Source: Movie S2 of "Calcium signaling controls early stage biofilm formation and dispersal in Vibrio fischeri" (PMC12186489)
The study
The authors adapt a static time-lapse microscopy assay to follow V. fischeri on a glass surface, and compare natural isolates, mutants and growth conditions to find what affects biofilms.

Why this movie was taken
It compares the parent strain with mutants lacking biofilm components known from earlier work. Top row, left to right: ES114 (wild-type parent), ΔbcsA (no cellulose), ΔsypQ (no symbiosis polysaccharide, SYP). Bottom row: ΔlapV-1500 (no large surface adhesin LapV), then the triple mutant lacking all three; the bottom right panel is empty. Diluted bacteria were left for 1 h in a borosilicate glass chamber, washed, and given tTBS medium with 10 mM CaCl2 at 25°C; imaging began 45 min after the medium change. Label-free differential interference contrast (DIC), 40X air objective, no fluorescent markers. One frame every 5 min for 10 h; no clock or scale bar. Panels in the matching figure are 46 µm wide; the movie panels may be the same.

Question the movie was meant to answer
How do the bacteria behave on the glass over time, and does this differ when one or all three components are missing?

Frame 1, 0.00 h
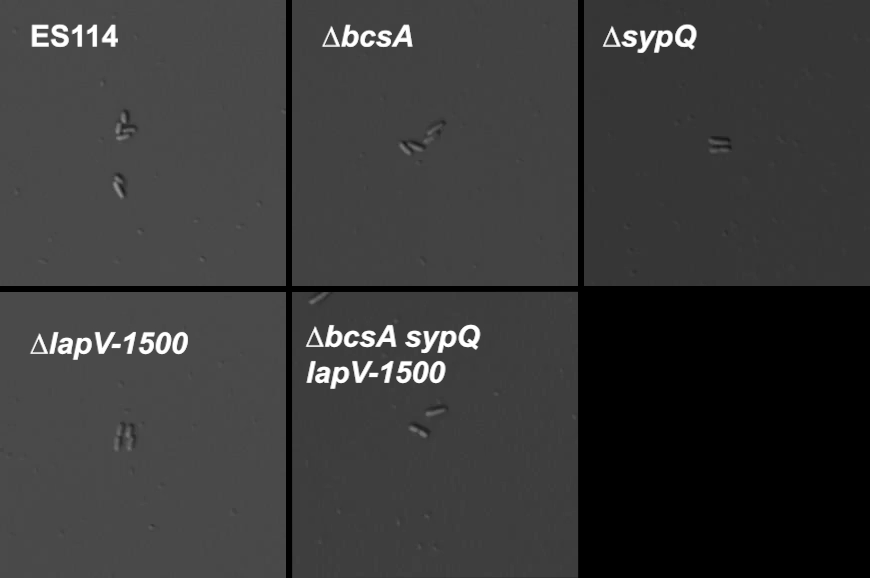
Vibrio fischeri, the rod-shaped light-organ symbiont of the bobtail squid, is at the founding stage of surface growth here. Each panel holds only a few rods on the glass: two small groups in ES114, and pairs or loose handfuls in the mutants. These cells remained through the wash and the 45 min before imaging, so even the triple mutant has some cells at the surface. Cellulose, SYP and LapV are therefore not strictly required for first contact, though one frame cannot show how firmly the cells are held or how many were lost.

From other work, BcsA synthesizes cellulose, SypQ is a glycosyltransferase needed for SYP, and LapV belongs to a family of giant adhesins that tether cells to surfaces. Calcium, supplied here at 10 mM, acts through the enzyme CasA to raise c-di-GMP, which promotes cellulose and restrains swimming [PMC8576532]. In ES114, calcium alone did not induce cohesive SYP-dependent colonies; the vitamin pABA was needed too [PMC8546588]. Losing SypQ may therefore matter little here.

Several rods lie side by side, most clearly in ΔsypQ and ΔlapV-1500, where constrictions in the ΔlapV-1500 rods suggest division. These pairs are probably recent sisters that have slid alongside each other. Unlabelled DIC reveals the cells but not the matrix, so its role must be inferred from whether daughters stay, pack together, pile up or leave. No strain difference can yet be read from so few founders.

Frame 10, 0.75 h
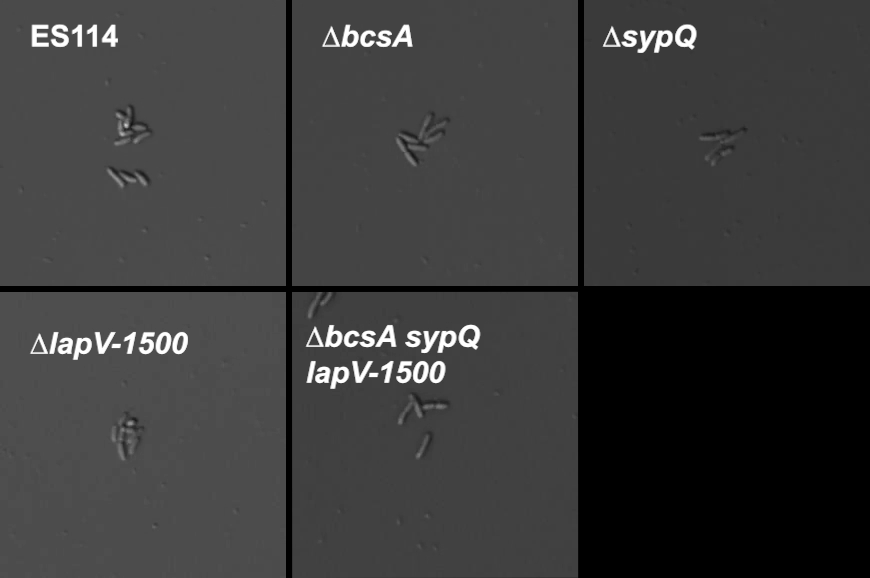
All five strains are growing and dividing on the glass, so losing cellulose, SYP and LapV, singly or together, does not prevent early growth at the surface. Rods lengthen and most groups gain cells, roughly one doubling in places. In ΔsypQ the side-by-side pair becomes about four rods, which slide past one another and splay apart but stay in contact.

The first hint of a difference is how daughters stay together. By 0.17 h the triple mutant's two founders have become about four short, separated cells; these later shift, and one isolated rod swings to a new angle by 0.75 h. This suggests weak cell-to-cell and surface holding, perhaps a pole-only contact, but swimming or fluid motion could also contribute. ES114's lower group rearranges too, so mobility alone does not separate the strains.

ΔlapV-1500 stays compact. Bright spots within its cluster and ES114's upper group probably mark rods tilted off the glass as crowded neighbours push.

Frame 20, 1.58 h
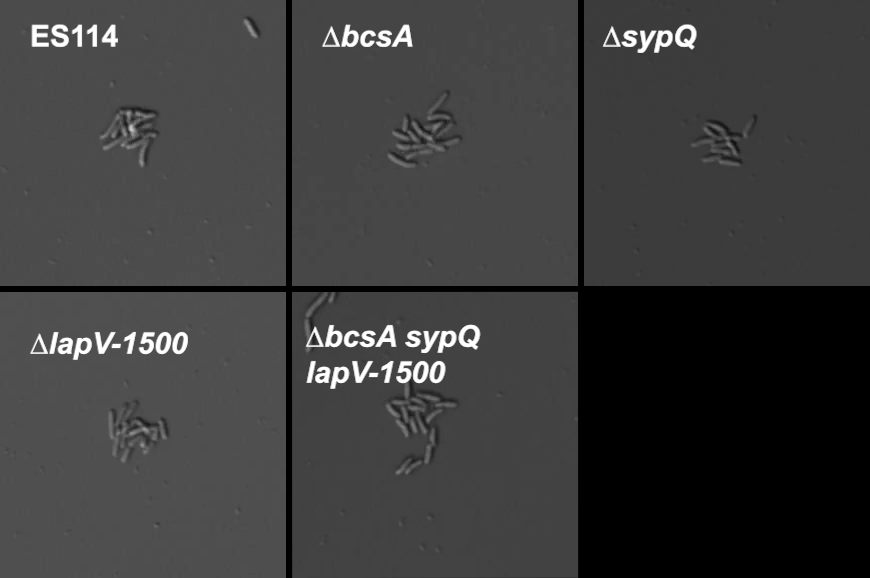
All five strains keep multiplying, but staying attached is not simply a matter of having the full matrix. The clearest change is in wild-type ES114, whose lower group still has about three rods at 1.17 h, one at 1.25 h and none by 1.50 h. As two of them leave at 1.25 h, a rod appears against the upper cluster, so at least one may have rejoined it; the others probably let go and swam or drifted off. The upper cluster meanwhile grows and rearranges around a bright, probably tilted rod. Another rod settles far from the cluster by 1.42 h and stays, so surface and medium still exchange cells.

ΔbcsA, ΔsypQ and ΔlapV-1500 each enlarge into loose, mostly flat clusters of splayed rods, likely pushed apart by elongation.

The triple mutant now has a similar-sized patch, with a tail of rods placed nearly end to end, as expected when sisters divide and stay put. This weakens my earlier suggestion that its cells are held unusually loosely; no matrix-dependent difference is evident yet.

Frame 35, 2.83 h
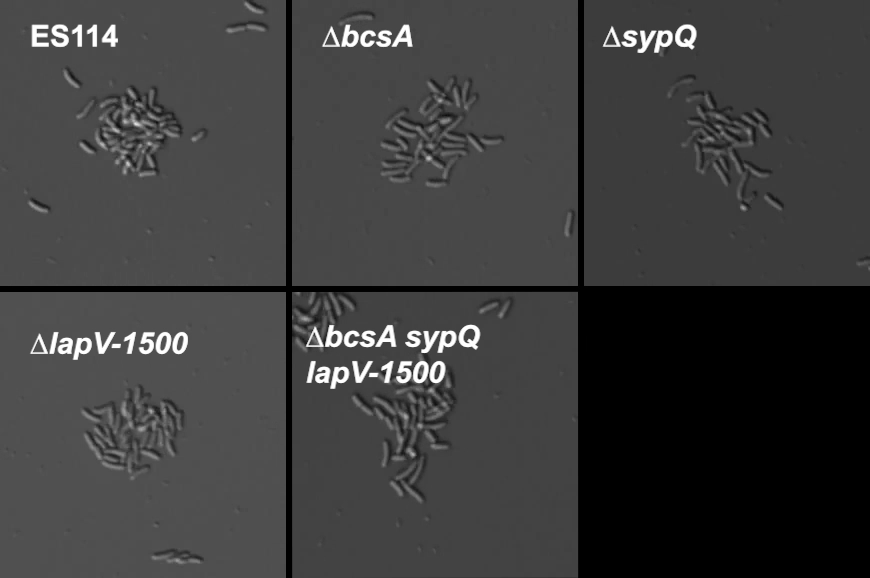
The first plausible strain difference appears as all five strains go through roughly one to one and a half more doublings. ES114 daughters now crowd into a dense, rounded cluster with overlapping rods and bright spots, most clearly from 2.42 h. Some cells are probably being forced up off the glass because neighbours hold together and resist sliding outward. ΔbcsA, ΔsypQ and the triple mutant instead spread as flatter, irregular patches with open glass between rods, as expected if elongating cells simply push apart. ΔlapV-1500 is rounded but also open, its outer rods splayed. This fits matrix-mediated cohesion in the wild type, but one cluster per strain, from unequal founders, is weak evidence.

Recruitment does not require the missing components. A cell that appears away from the ΔlapV-1500 cluster by 1.83 h stays and becomes a row of about four by 2.67 h, and rods also appear near the triple mutant. Single rods come and go around ES114 too, so its compact cluster coexists with loosely held or newly arriving cells.

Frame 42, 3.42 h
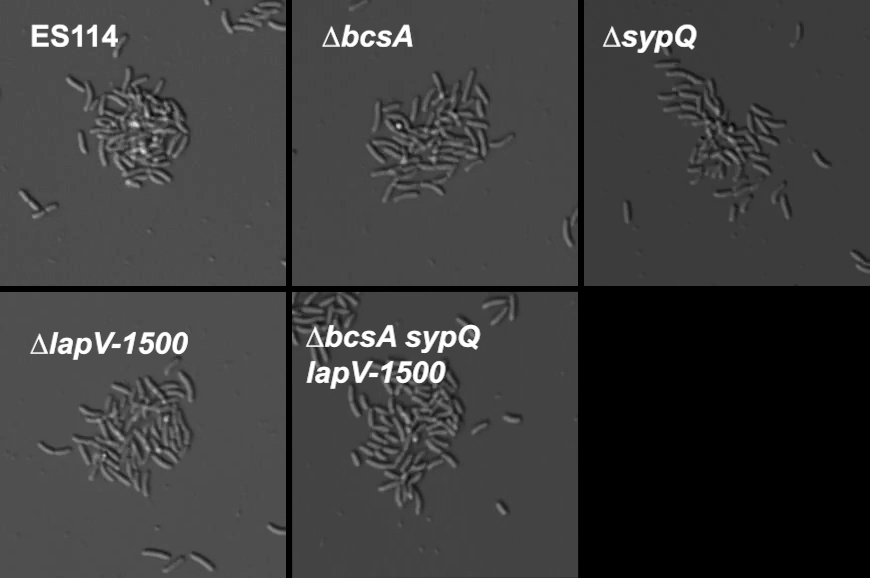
Growth continues in every strain, but the new cells are accommodated differently. ES114's main cluster stays round and widens only modestly while overlapping rods and persistent bright spots build up at its centre. Some new cells are therefore probably tilting or stacking off the glass, as cohesive matrix would favour. ΔbcsA mostly spreads sideways, and ΔsypQ extends an arm of roughly parallel rods, as if elongating sisters simply push outward.

Packing alone is a poor readout, however. The triple mutant fills many of its gaps and looks fairly dense though mostly flat, and ΔlapV-1500 closes its open centre, with a few bright spots of its own. Crowding by division can explain much of this without matrix.

Holding is incomplete everywhere. A rod beside ES114's cluster is gone by 2.92 h, one below ΔbcsA comes and goes, and ΔlapV-1500's separate row breaks up into spaced rods. New singles appear near ΔsypQ and the triple mutant. Lone arrivals can also found colonies: where ES114's first settler landed, a group of about eight rods now stands at the field edge, and a second rod, on the glass by 2.83 h, has divided, its daughters still touching at an angle.

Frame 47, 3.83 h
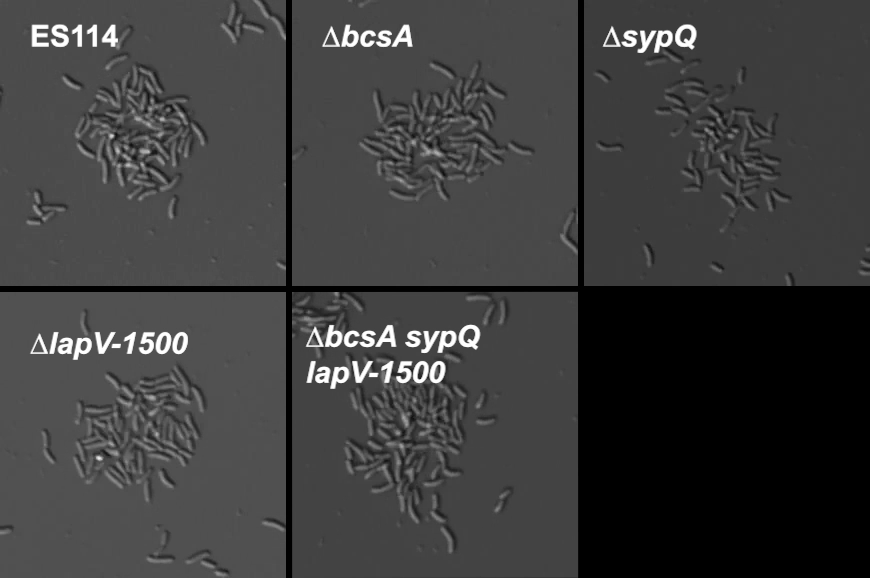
Retention is now shaping these colonies as much as division, most clearly in ΔsypQ. Its arm of parallel rods breaks into spaced cells and the whole patch gains little or even thins, while single rods appear and vanish around it. Cells are probably letting go about as fast as they are born. Missing SYP could weaken the hold between daughters, but ES114 may make little SYP without pABA, so chance local loss is as good an explanation.

The triple mutant also argues against a simple matrix reading. Its main patch becomes larger and denser, with a trail of rods beyond its edge, yet the neighbouring patch at the panel border loses many cells. Local growth and loss thus differ even within one genotype. ΔlapV-1500 also rearranges with little obvious net gain, while ΔbcsA fills in and crowds its centre.

ES114 widens and its bright centre opens into gaps, so the earlier overlap was not a stable stack; tilted rods may have settled back outward or left. A rod that lands beside it by 3.67 h remains, and its distant pair becomes a small group.

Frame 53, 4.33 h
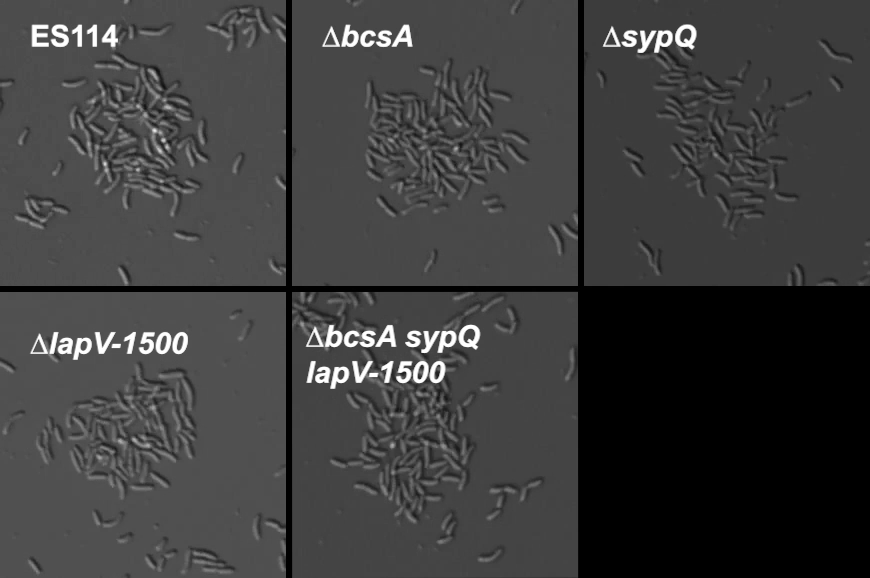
Division is still adding cells, but release and recruitment are reshaping the colonies in every strain. The triple mutant shows exchange most abruptly: the trail below its patch shortens by 4.17 h, then at 4.25 h one continuous, wavy thread many cell lengths long lies across its tip, blurred at one end, and five minutes later it is gone. Rods beside it keep their places before and after, so the colony did not peel off. It was probably an undivided filament or chain from the medium that touched down and left; it is far too long to have grown there in five minutes.

ΔsypQ refills its thinned patch and arm with well-spaced, flat rods, so the earlier near-balance of birth and loss was temporary. ΔbcsA also becomes fuller and mostly flat, while ΔlapV-1500's main cluster gains little as its satellites multiply.

ES114's cluster broadens around open gaps, with bright, probably tilted rods along one side. Several rods settle nearby from 4.17 h and persist, while its distant groups expand. Wild-type colonization therefore proceeds through recruitment and multiple growing groups, and compactness still does not separate the strains cleanly.

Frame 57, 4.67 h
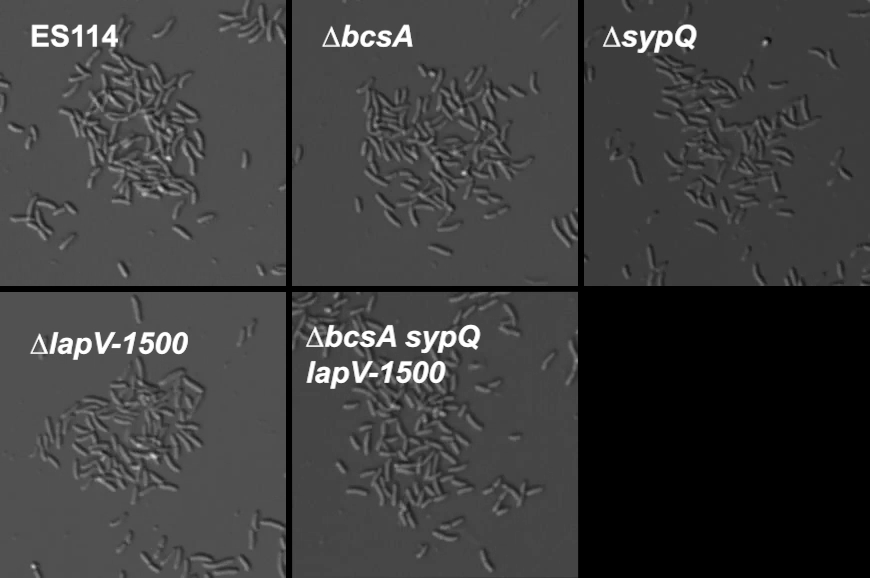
The colonies are loosening more than they are filling in, as elongation pushes rods apart and departures offset births. The 20-minute interval is probably less than one division cycle. ΔbcsA changes most: its crowded patch opens into separated rods, with clear glass between them and cells fanning out below, so its earlier filling-in did not last. The triple mutant first reaches further down, then has wide gaps by 4.67 h. ΔsypQ loses much of its lower end while a side arm of roughly parallel rods grows, so spreading and loss continue together.

ES114 also keeps an open centre, and its line of bright, probably tilted rods is largely gone, so full matrix capacity has not yet produced stable stacking. ΔlapV-1500 holds together about as well, with some central gaps closing.

A few outlying rods beside the triple mutant stay and multiply into small groups, showing that some cells hold without all three components. Faint streaks beside the triple mutant at 4.42 h and ΔbcsA at 4.67 h may be passing swimmers, a plausible source of exchange.

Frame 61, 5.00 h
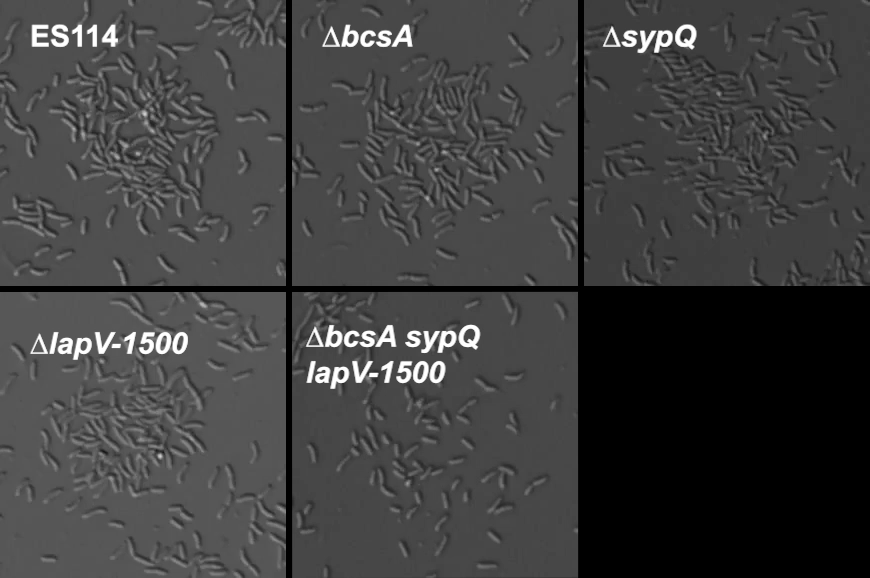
The triple mutant suddenly fails to hold its colony. Its patch fills in and becomes crowded by 4.83 h, then within five minutes loses roughly half of its cells, leaving scattered rods and open glass that are sparser still at 5.00 h. A wavy filament or chain that lands beside it at 4.75 h outlasts the first loss but is gone by 5.00 h. Death or slower division could not clear cells this fast, so many probably detached together, by swimming or in moving fluid. With LapV absent, shedding of that adhesin cannot be the trigger. Weak anchorage fits, but a local disturbance remains possible.

The other strains gain cells, by roughly a third to a half or more in these 20 minutes. ΔsypQ and ΔbcsA refill and widen, reversing their recent thinning, and ΔlapV-1500's cluster grows denser. Around these colonies and ES114's, new rods appear in open areas faster than local division easily explains, suggesting settlement of swimmers, perhaps cells already released elsewhere in the chamber. The single mutants thus still hold growing colonies, hinting that the components partly compensate for one another.

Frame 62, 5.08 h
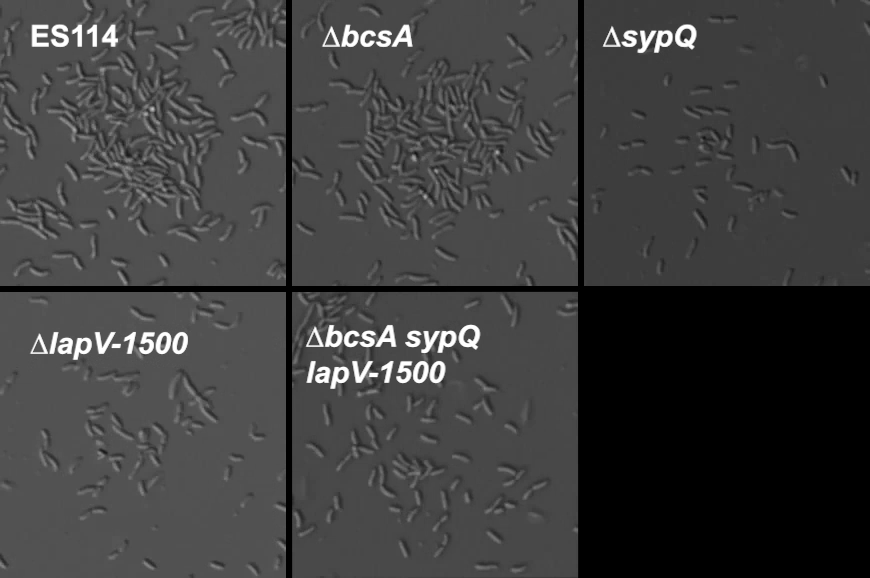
ΔsypQ and ΔlapV-1500 now shed most of their cells within five minutes, much as the triple mutant did shortly before. ΔsypQ keeps only scattered rods around a small central knot, and ΔlapV-1500 a few broken groups. Outlying groups vanish too, so the release is not confined to crowded centres. Some rods, such as the outer pair and the angled rods beside ΔlapV-1500's cluster, stay in place, so cells left selectively rather than as one sheet. Blurred rods among these survivors may be tilted or held by one pole.

ES114 and ΔbcsA remain crowded and even fill in slightly. This weakens my suggestion that the single mutants compensate: SYP and LapV may each be needed to hold cells at this stage, while cellulose so far seems dispensable. The near-shared timing suggests a common cue, perhaps oxygen depletion or a switch to swimming, but a disturbance of the chamber could also expose weak anchorage. The triple mutant stays sparse.

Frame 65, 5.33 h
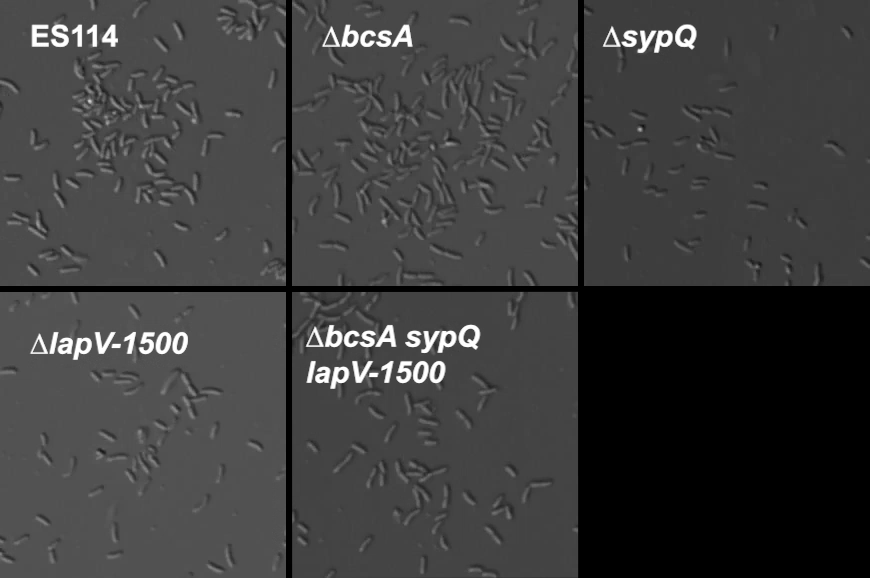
Wild-type ES114 now releases cells too, so mass detachment is not a defect of the mutants. Its colony is still crowded at 5.17 h but loses roughly half its rods by 5.25 h, from the centre, edge and satellite groups alike. ΔbcsA stays full until 5.25 h, then opens into separated rods by 5.33 h while keeping the largest colony.

This corrects my reading that SYP and LapV are each needed to hold cells at this stage: their loss may instead bring release earlier or make it more complete, since ES114 retains more cells than ΔsypQ or ΔlapV-1500. All five strains thin within about half an hour but in sequence, which favours a shared physiological cue, perhaps falling oxygen or a switch to motility, over one jolt. Sequential disturbances cannot be excluded.

ES114's survivors hardly move between 5.25 and 5.33 h, suggesting firmly anchored cells remain. ΔsypQ, ΔlapV-1500 and the triple mutant stay sparse; rods still come and go around ΔsypQ, so exchange with the medium continues.

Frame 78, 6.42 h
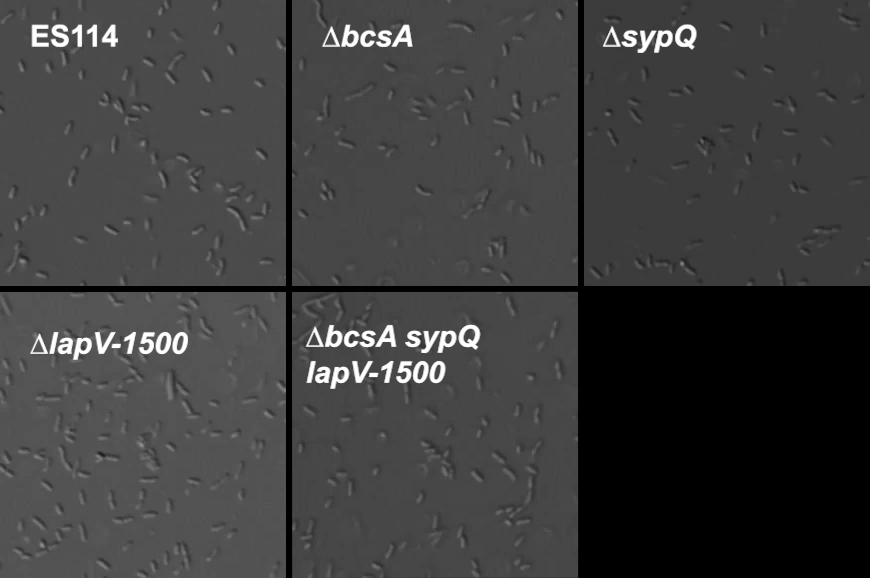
All five strains now converge on the same state, a sparse, scattered surface population in place of a colony. ΔbcsA sheds most of its large colony within five minutes, by 5.42 h, as abruptly as ΔsypQ and ΔlapV-1500 did, whereas ES114 erodes stepwise: its upper cluster persists through 5.83 h, thins at 6.08 h, and by 6.25 h is a small knot with a broken trail of rods. This corrects my reading that ES114's survivors were firmly anchored; most only left later, so the full matrix at most slows release here.

Surface and medium keep exchanging cells. ΔlapV-1500 gains many rods by 6.08 h, spread across formerly open glass rather than around its old cluster, which points to settling swimmers more than local division. LapV is thus not needed for this reattachment. The triple mutant also gains a winding group of rods by 6.08 h, then partly loses it.

Many rods look shorter than at 5.33 h, probably because growth is slowing relative to division as nutrients or oxygen run down, a plausible cue for dispersal.

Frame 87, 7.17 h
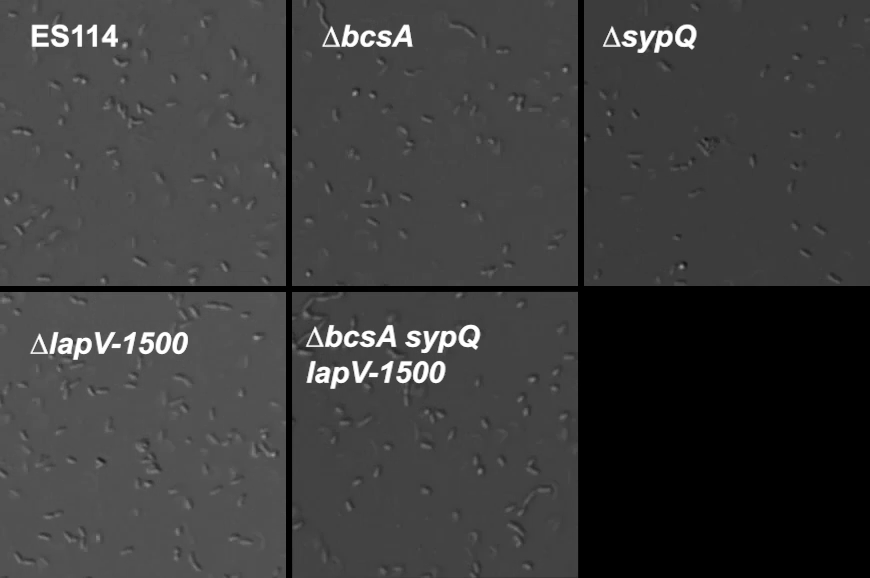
Little biomass is being rebuilt: all five strains stay sparse, ΔlapV-1500 least so, and the attached population turns over instead of regrowing into colonies. In ES114, the broken trail and its long curved rod are largely gone by 6.67 h. Rods gather on nearby open glass at the same time, but most have gone by 7.17 h. That is too quick for division and death, so swimmers are probably settling briefly and leaving again.

A few cells hold much longer. Small knots in ES114, ΔsypQ and ΔlapV-1500, and in ΔbcsA a filament at the field edge and a short chain near it, keep their place throughout, so ES114 does retain a stable minority, which qualifies my last correction. None of the three components is by itself essential for such holding. The knots hardly grow, so these cells may be dormant or damaged as well as stuck. The triple mutant's winding group instead fills in until about 7.00 h, then thins, while ΔbcsA, ΔsypQ and ΔlapV-1500 lose cells overall.

Rods are shorter still in every strain, and small bright cells, perhaps standing on one pole, appear in several. This supports slowing growth with continued division, probably from nutrient or oxygen limitation.

